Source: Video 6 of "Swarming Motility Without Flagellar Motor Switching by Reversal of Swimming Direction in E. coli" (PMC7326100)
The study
The authors film Escherichia coli lacking cheY, whose flagellar motors turn only counterclockwise and do not switch direction ("smooth swimmers"). They track single cells and, in other movies, stained flagella, to study how such cells move in crowded surroundings, both in swarms on agar and in liquid.

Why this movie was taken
It extends the work from swarm cells to ΔcheY cells grown in bulk liquid (TB medium). The suspension is held as a quasi-two-dimensional water layer between a glass coverslip and a thin PDMS sheet, at about 5 cells per 100 µm². Single fluorescence channel, shown in grey: the bright signal is the labelled cell body (probably mCherry; the paper does not name the label for this movie). Flagella are not visible here, and unlabelled neighbours, if present, would not be seen. One panel; printed clock from 0.00 to 1.64 s over 42 frames, about 0.04 s apart. Scale bar 3 µm.

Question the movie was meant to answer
How do the path, speed and body orientation of a liquid-grown ΔcheY cell behave over time in this confined layer?

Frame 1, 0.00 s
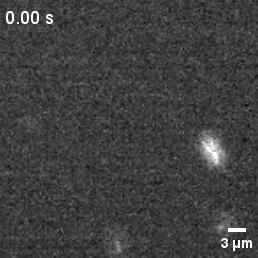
The system is a single E. coli cell driven by several flagella, each a helical filament turned by a rotary motor that runs on the inward flow of protons. In wild-type cells, phosphorylated CheY binds the motor and switches it from counterclockwise to clockwise, which loosens the flagellar bundle and makes the cell tumble into a new heading. Without cheY the motors turn only counterclockwise, so the bundle should stay together behind one pole and push the cell in long, smooth runs. Any sharp turn, stall or reversal would then need another cause, such as contact with a neighbour or wall, or the bundle shifting around the body. The thin water layer tests this by keeping the cell close to two surfaces and among other bacteria.

At the start, one labelled cell lies in or near focus as an elongated rod, roughly 5–6 µm long including blur, its long axis tilted steeply across the field. Fainter, diffuse patches nearby are probably other labelled cells at different depths, which would mean the layer leaves some vertical room. A single frame cannot show whether the cell is swimming, and with its flagella unseen, neither pole can yet be called the front.

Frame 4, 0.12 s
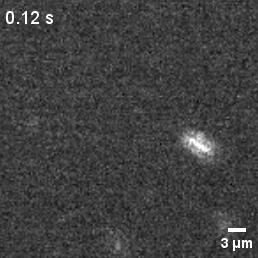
The cell is actively swimming, with one pole now consistently in front, so its flagellar bundle is probably pushing from the opposite pole. The body advanced about 2.5 µm in 0.12 s, roughly 20 µm/s, which is typical of free-swimming E. coli in liquid. The faint neighbouring cells stayed put, but they may be stuck to a surface and so cannot rule out flow. Better evidence for self-propulsion is that the last two steps lie within a few degrees of the body's own axis.

The body axis also swung by about 30°, mostly in the first and last steps. The cell at first moved mainly sideways to its axis, then along it. Thermal rotation should turn a cell this size by only several degrees in this time. Probably the body is wobbling as it counter-rotates against an off-axis bundle, which would be undersampled at 0.04 s per frame. A torque from a nearby surface or an unlabelled neighbour could also contribute. The cell did not stall or reverse, so nothing here suggests that the bundle fell apart.

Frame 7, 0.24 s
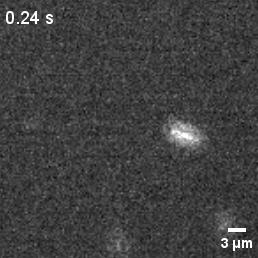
The cell is still on an uninterrupted run, as expected if counterclockwise-only motors keep its bundle together behind the trailing pole. The upper-left pole stays in front, and the body advances about 3 µm in 0.12 s, roughly 25 µm/s, with progress in every step and no stall. Travel now lies close to the body axis, so thrust and body are better aligned than at the start. The faint neighbours again stay nearly still.

The axis turns by roughly 10–15°, gradually and in the same overall sense as before. This slightly weakens wobble as the whole explanation, since wobble should swing the body back and forth, although sampling at 0.04 s could disguise that. A weak steady torque is possible: near a solid surface, *E. coli* is known to curve because body and bundle counter-rotate against the wall. Rotational diffusion could supply much of this smaller turn, and the blurred outline makes the angle uncertain, so a curved path is not yet established.

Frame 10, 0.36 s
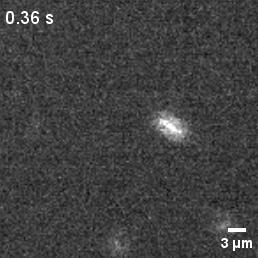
The cell keeps swimming without a break, so its counterclockwise-turning motors are probably still holding a working bundle behind the same trailing pole. The body covers about 2.7 µm in 0.12 s, or 22–24 µm/s, with similar progress in every step and within a few degrees of its long axis. It also stays in focus, so it is travelling roughly parallel to the two surfaces.

The body axis now turns back by about 10°, toward its earlier, steeper tilt. This weakens the idea of a steady wall torque, which should keep turning the cell in one sense, and fits better with wobble around a nearly straight path. Wobble is still unproven: the change is gradual, sampling every 0.04 s can disguise faster body rotation, and thermal rotation alone could produce a turn of this size. The faint cells barely move, and no visible neighbour is close enough to have pushed the swimmer.

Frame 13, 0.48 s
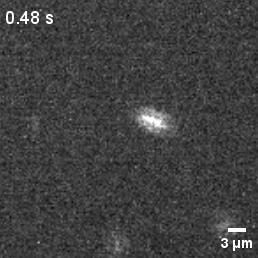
The cell is still on a smooth run, covering about 3 µm in 0.12 s, or roughly 25 µm/s, with nearly equal steps. Thrust is therefore steady, as expected if counterclockwise-only motors keep the bundle intact behind the same trailing pole.

The body axis changes sense again: it swings by about 15° toward a shallower tilt over the first two steps, then eases back by a few degrees. The path stays shallower than the axis, so the cell begins this stretch slightly oblique to its travel and then lines up better. Repeated turning back and forth at constant speed strengthens the case for wobble, probably from a bundle pushing off-centre, although each change is close to what blur and thermal rotation could give.

My earlier note discounted a wall torque too firmly, because wobble could be superimposed on a slow curve: the axis is now much shallower than at the start. The longer path must decide. The faint neighbours hold their places, and no collision is visible.

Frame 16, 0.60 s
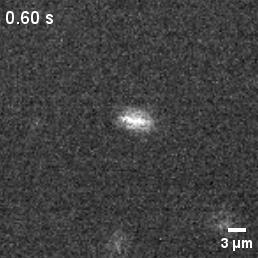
The cell keeps up its run, covering about 2.9 µm in 0.12 s, or roughly 24 µm/s. Its steps shorten slightly, from about 1.0 to 0.9 µm. Thrust therefore holds, as expected if counterclockwise-only motors keep a bundle working behind the same trailing pole.

The body axis holds its tilt for one step, swings about 10° shallower in the next, then stays there. One swing without a return neither proves nor excludes wobble, in which the body counter-rotates against a bundle pushing off-centre.

The path bends more than the body does. It passes through level and ends almost 20° beyond the body axis, so the cell now slips partly sideways in every step. Since the early frames the heading has turned by about 45° in one sense, along an arc of roughly 15 µm radius. That is more than rotational diffusion should give a swimmer of this size in half a second. A steady torque is therefore likely, probably from a nearby surface, because non-tumbling *E. coli* is known to circle close to solid boundaries (PMC4438609). An unlabelled neighbour pressing on one side could also push the cell off its axis. No labelled cell is near enough to do so.

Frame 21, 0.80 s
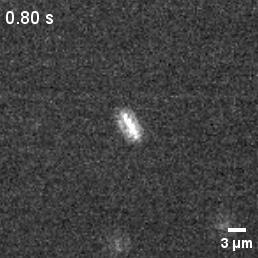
The cell has interrupted its smooth run: it stalls, then turns almost on the spot. It still advances about 0.7 µm in the first step, already slower than before, then makes no forward headway, creeping only a few tenths of a micrometre sideways. Net thrust is therefore lost or opposed. The body axis begins to turn as the cell stops, by about 12° in 0.08 s, then swings another 35° in the next 0.08 s, back to a steep tilt and against the earlier slow bend. The trailing pole sweeps about twice as far as the front pole.

This turn is too large for thermal rotation and, unlike the earlier swings, comes with a near-complete stop, so an active torque is likely. The cell stays elongated and in focus, so it did not simply swim out of the plane. Without CheY, motor switching is not expected. Probably the bundle has loosened or is shifting around the body, though an unlabelled neighbour or brief contact with a surface could block and pivot the cell. No labelled neighbour is near. Which pole leads when swimming resumes will help: a switch would favour bundle relocation.

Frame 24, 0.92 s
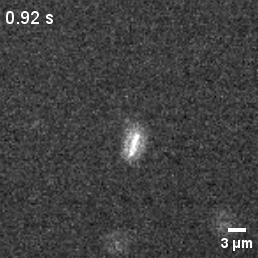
The cell has resumed swimming with its former trailing pole in front, the pole switch my last note said would favour bundle relocation. In the first 0.04 s it shifts about 0.5 µm, obliquely backward. It then backs 1.6 µm in a single frame, exactly along its own axis, while that axis turns by only about 10°. This is a true reversal relative to the body, at about 40 µm/s, and identifying the leading pole needs no guess about rotation. Such a cell stops almost at once when thrust ends, so rebound cannot explain this; a bundle probably now pushes from the opposite pole. With counterclockwise-only motors, this would require the filaments to swing around the body, not the motors to reverse.

The body axis then turns about 35° in the final step, in the same sense as the turn during the stall and with the cell still moving at about 26 µm/s. The re-forming bundle perhaps pushes off-centre. An unlabelled neighbour could still have struck or turned the cell. The faint neighbours hold still, though they may be attached and so say little about flow. Sustained swimming this way would strengthen the case for reversal.

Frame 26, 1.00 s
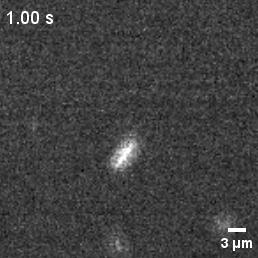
The cell is swimming steadily again with its former trailing pole in front, which supports the idea that a working bundle now pushes from the opposite end. It advances about 2.3-2.5 µm in 0.08 s, or roughly 30 µm/s, at least as fast as before the stall, and the second step is slightly longer than the first. A passive shove from a neighbour should fade almost at once, so continued travel points to the cell's own thrust.

The body axis turns another 20° or so in the same sense, mostly in the first step, while the cell moves obliquely to its axis; then the two line up better. The bundle may be settling behind the new rear pole, though ordinary wobble could look similar.

With the body turned by roughly 110° since the stall began, the cell leaves on a new course rather than retracing its path. It had already backed along its axis before most of the recent rotation, so the same pole still leads unless the body flipped through a much larger angle between two frames, which is unlikely.

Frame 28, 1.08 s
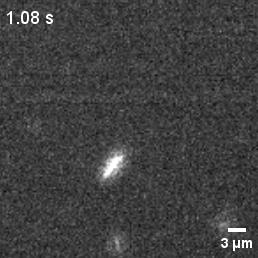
The cell has settled into a smooth run with its former trailing pole in front. This makes the earlier stall and turn look like a brief reorganisation of the propulsion rather than lasting damage or motor failure. It covers about 2.7 µm in 0.08 s, or 33-34 µm/s, so thrust is well sustained and the cell is somewhat faster than before the stall. A tighter or better-placed bundle could explain the gain, but so could a change in distance from the surfaces, and the unseen flagella cannot decide.

The large rotation has essentially ended: the axis becomes only a few degrees shallower. The path runs about 10-13° shallower than the axis, so the new bundle pushes nearly, but not exactly, along the body. The body also looks narrower and brighter along its midline than in the first run. It may have come closer to the focal plane or be wobbling less, but a faint neighbour sharpens at about the same time, so a small focus shift could do this too. Sustained travel makes a push from an unlabelled neighbour less likely as the propulsion, though contact could still have triggered the turn.

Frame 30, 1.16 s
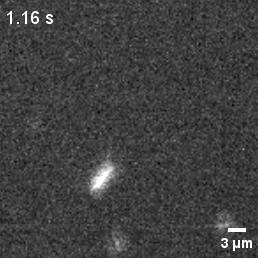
The cell continues its run with the same former trailing pole in front. The propulsion that formed after the stall has therefore now lasted about a third of a second. The body advances about 2.8 µm in 0.08 s, or roughly 35 µm/s, with the second step the longer. That speed is at least as high as in the previous interval, so the reorganised bundle is probably pushing at full strength.

The body axis steepens by about 8° in the first step and returns to its former tilt in the second, while the average path stays within about 10° of the axis. A swing and return at sustained speed fits wobble, though it is close to the outline's uncertainty. If real, it suggests that the new bundle also pushes slightly off-centre as the body counter-rotates. The faint neighbours hold still and remain more than 10 µm away, so no visible contact is involved.

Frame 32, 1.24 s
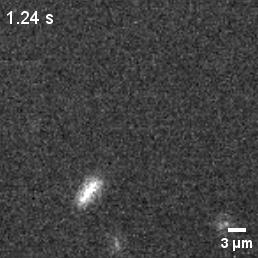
The cell continues its smooth run with the same former trailing pole in front, and it is now faster than before. The body covers about 3.1 µm in 0.08 s, or roughly 39 µm/s, in two nearly equal steps. Speed has therefore risen since the body finished turning, from about 30 µm/s to a value well above the 25 µm/s of the first run, and it is high for *E. coli*. Motors that had simply restarted would reach full speed much sooner, so a gradual gain could reflect filaments gathering into a tighter or better-centred bundle. Lower drag farther from a surface could do the same. Less wobble is a third possibility: in other *E. coli*, swimming speed was higher where body wobble was smaller (PMC4938119). The body keeps the narrower outline it took on after the stall, which fits less wobble or a changed depth but proves neither.

The axis shifts by only 2-3° between frames, little more than the outline's uncertainty. The path runs about 10° shallower than the axis, so the cell still slips slightly sideways and its thrust is not perfectly centred.

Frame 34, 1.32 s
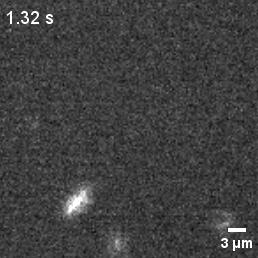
The cell stays on its run with the same former trailing pole in front, but it has slowed. The body advances about 2.7 µm in 0.08 s, or roughly 33 µm/s, and its second step is somewhat shorter than the first. A progressively tightening bundle is therefore not enough to explain the speed, because the 39 µm/s was not sustained. Speed is probably fluctuating, perhaps with distance from the surfaces, slight changes in bundle shape, or apparent motion of the body's centre as it wobbles. Nothing suggests a new stall.

The body axis tips about 9° shallower in the first step and returns by 3-4° in the second, which could be weak wobble but is close to the outline's uncertainty. The path lies about 5° shallower than the axis in both steps, so body and travel are slightly better aligned than before and thrust is directed nearly along the body. The faint neighbours hold their places, the nearest about 10 µm away, so visible contact does not explain the slowing.

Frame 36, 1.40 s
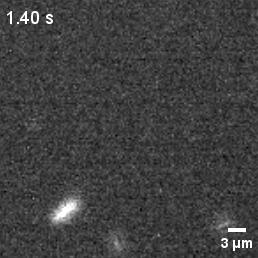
The cell keeps swimming with the same former trailing pole in front, so the slowing in my last note did not lead to another stall. The body advances about 2.4 µm in 0.08 s, or 29-30 µm/s, in two similar steps, still a little slower than in the previous interval. Propulsion has therefore lasted more than half a second since the reversal while declining from its peak. That is what one would expect if counterclockwise-only motors keep the bundle that probably re-formed at the opposite end, with drag or bundle shape changing gradually.

The body axis tips about 7° shallower, evenly over the two steps. It begins about 10° steeper than the path and ends within a few degrees of it, so the body has turned into its direction of travel. Without a return swing, this could be part of a wobble, rotational diffusion or a weak surface torque. Its sense is opposite to the slow bend before the stall, which argues against one steady torque from the same surface. The faint neighbours hold still and distant.

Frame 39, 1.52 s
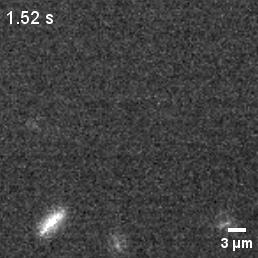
The cell is still swimming with the same former trailing pole in front, but it has slowed to about its original running speed. The body advances about 3.0 µm in 0.12 s, or roughly 25 µm/s, with the middle step slightly the shortest. From the 39 µm/s peak, speed has fallen fairly steadily. Higher drag nearer a surface, a less well-centred bundle, or swimming slightly out of plane could each explain this. The outline stays as narrow as in the earlier part of this run, so it gives no clear sign of a depth change.

The body axis holds its tilt for one step, then steepens by about 6°, undoing most of the previous shallowing. That return is more like wobble or random rotation than a steady surface torque. The path starts within a few degrees of the axis, lags behind as the body steepens, then steepens by about 10° in the last step until the two agree again. The body therefore turned first and its course followed, as expected if thrust acts along the body. The faint neighbours hold still and distant, so visible contact explains neither change.

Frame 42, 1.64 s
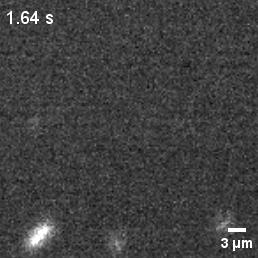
The cell ends the movie still on the run that followed its stall, which has now lasted about 0.8 s with the same former trailing pole in front. The body advances about 3.0 µm in 0.12 s, or roughly 25 µm/s, with a shorter final step, so the slowing from the 39 µm/s peak has levelled off at about the pre-stall speed. The rebuilt propulsion is therefore probably no stronger than the original, and the peak was transient.

The axis steepens by about 6° over two steps and largely returns in the last, around a path lying within a few degrees of it. That fits weak wobble, though rotational diffusion and the outline's uncertainty could account for much of it. The faint neighbours hold still.

Overall, this ΔcheY cell ran along a bending path, paused briefly, backed off along its own axis while its body turned by roughly 110°, and ran again. Motor switching is not expected, so bundle relocation remains the likeliest explanation, but unseen flagella and neighbours leave it unproven.

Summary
Each *E. coli* flagellum is a helical filament turned by a proton-driven rotary motor. Without CheY, the motors turn only counterclockwise, so the filaments should stay bundled behind one pole and push the cell in long runs. From 0.00 to about 0.64 s the tracked cell did this, swimming at about 20–26 µm/s along a path that bent by about 45° in one sense. Its body swung by about 30° at first, then by up to about 15°, probably wobbling against an off-axis bundle. From about 0.64 to 0.84 s it made almost no headway, and its body began turning as it stopped, by about 110° in all by 1.00 s. Between 0.84 and 0.88 s it backed 1.6 µm along its own axis, then swam off with its former trailing pole in front. Speed rose to about 39 µm/s by 1.24 s and settled near 25 µm/s by 1.64 s. The faint neighbours stayed in place, but they may be stuck to a surface; motion along the cell's own axis is the better sign of self-propulsion. Probably the bundle moved around the body to the other pole, but the flagella are unseen.

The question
The movie answers the descriptive question clearly for one cell, and the cause only partly. The path is two runs joined by a stall. Frames 0.00–0.60 s show the first run, 0.64–0.84 s the stall and the first half of the turn, and 0.84–1.64 s the reversal, the rest of the turn and the second run. Speed drops to nearly zero, then recovers and briefly exceeds its earlier value. The body follows the path to within about 10–20° during runs and turns sharply only around the stall. The pole switch is seen fairly directly, because the cell backed along its axis while that axis turned by only about 10°. Neither bundle relocation nor the trigger is shown. A companion movie of a stained ΔcheY swimming cell shows filaments splaying while the cell halts, then regathering on another side within about 0.4 s, which makes relocation plausible here. One event cannot say how often such cells reverse.

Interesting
1. The heading just after the event differed from that just before by only about 40–45°, although the body turned about 110°. A pole switch explains the mismatch: reversing thrust and turning the body partly cancel. ΔcheY cells might thus escape obstacles without motor switching. Moderately confident. Test: mark one pole and stain the filaments, with all neighbours labelled.

2. Speed overshot after the stall, then fell back. The new bundle may briefly have been better centred, or the cell may have moved away from and back toward a surface, changing drag. The rise and fall are fairly certain, the cause is not. Test: track cells in three dimensions while imaging filaments, and repeat in layers of different thickness.

3. The body looked narrower in the second run than in the first (about 2.2 against 2.6 µm at half brightness). Less wobble during each exposure could do this, and less wobble goes with faster swimming in other *E. coli* (PMC4938119). However, the later angle swings are only slightly smaller than those before the stall, the narrow outline outlasted the fast phase, and a faint neighbour also sharpened, so a focus or depth change is at least as likely. Low confidence. Test: film at several hundred frames per second with depth tracking, and compare wobble before and after reversals.

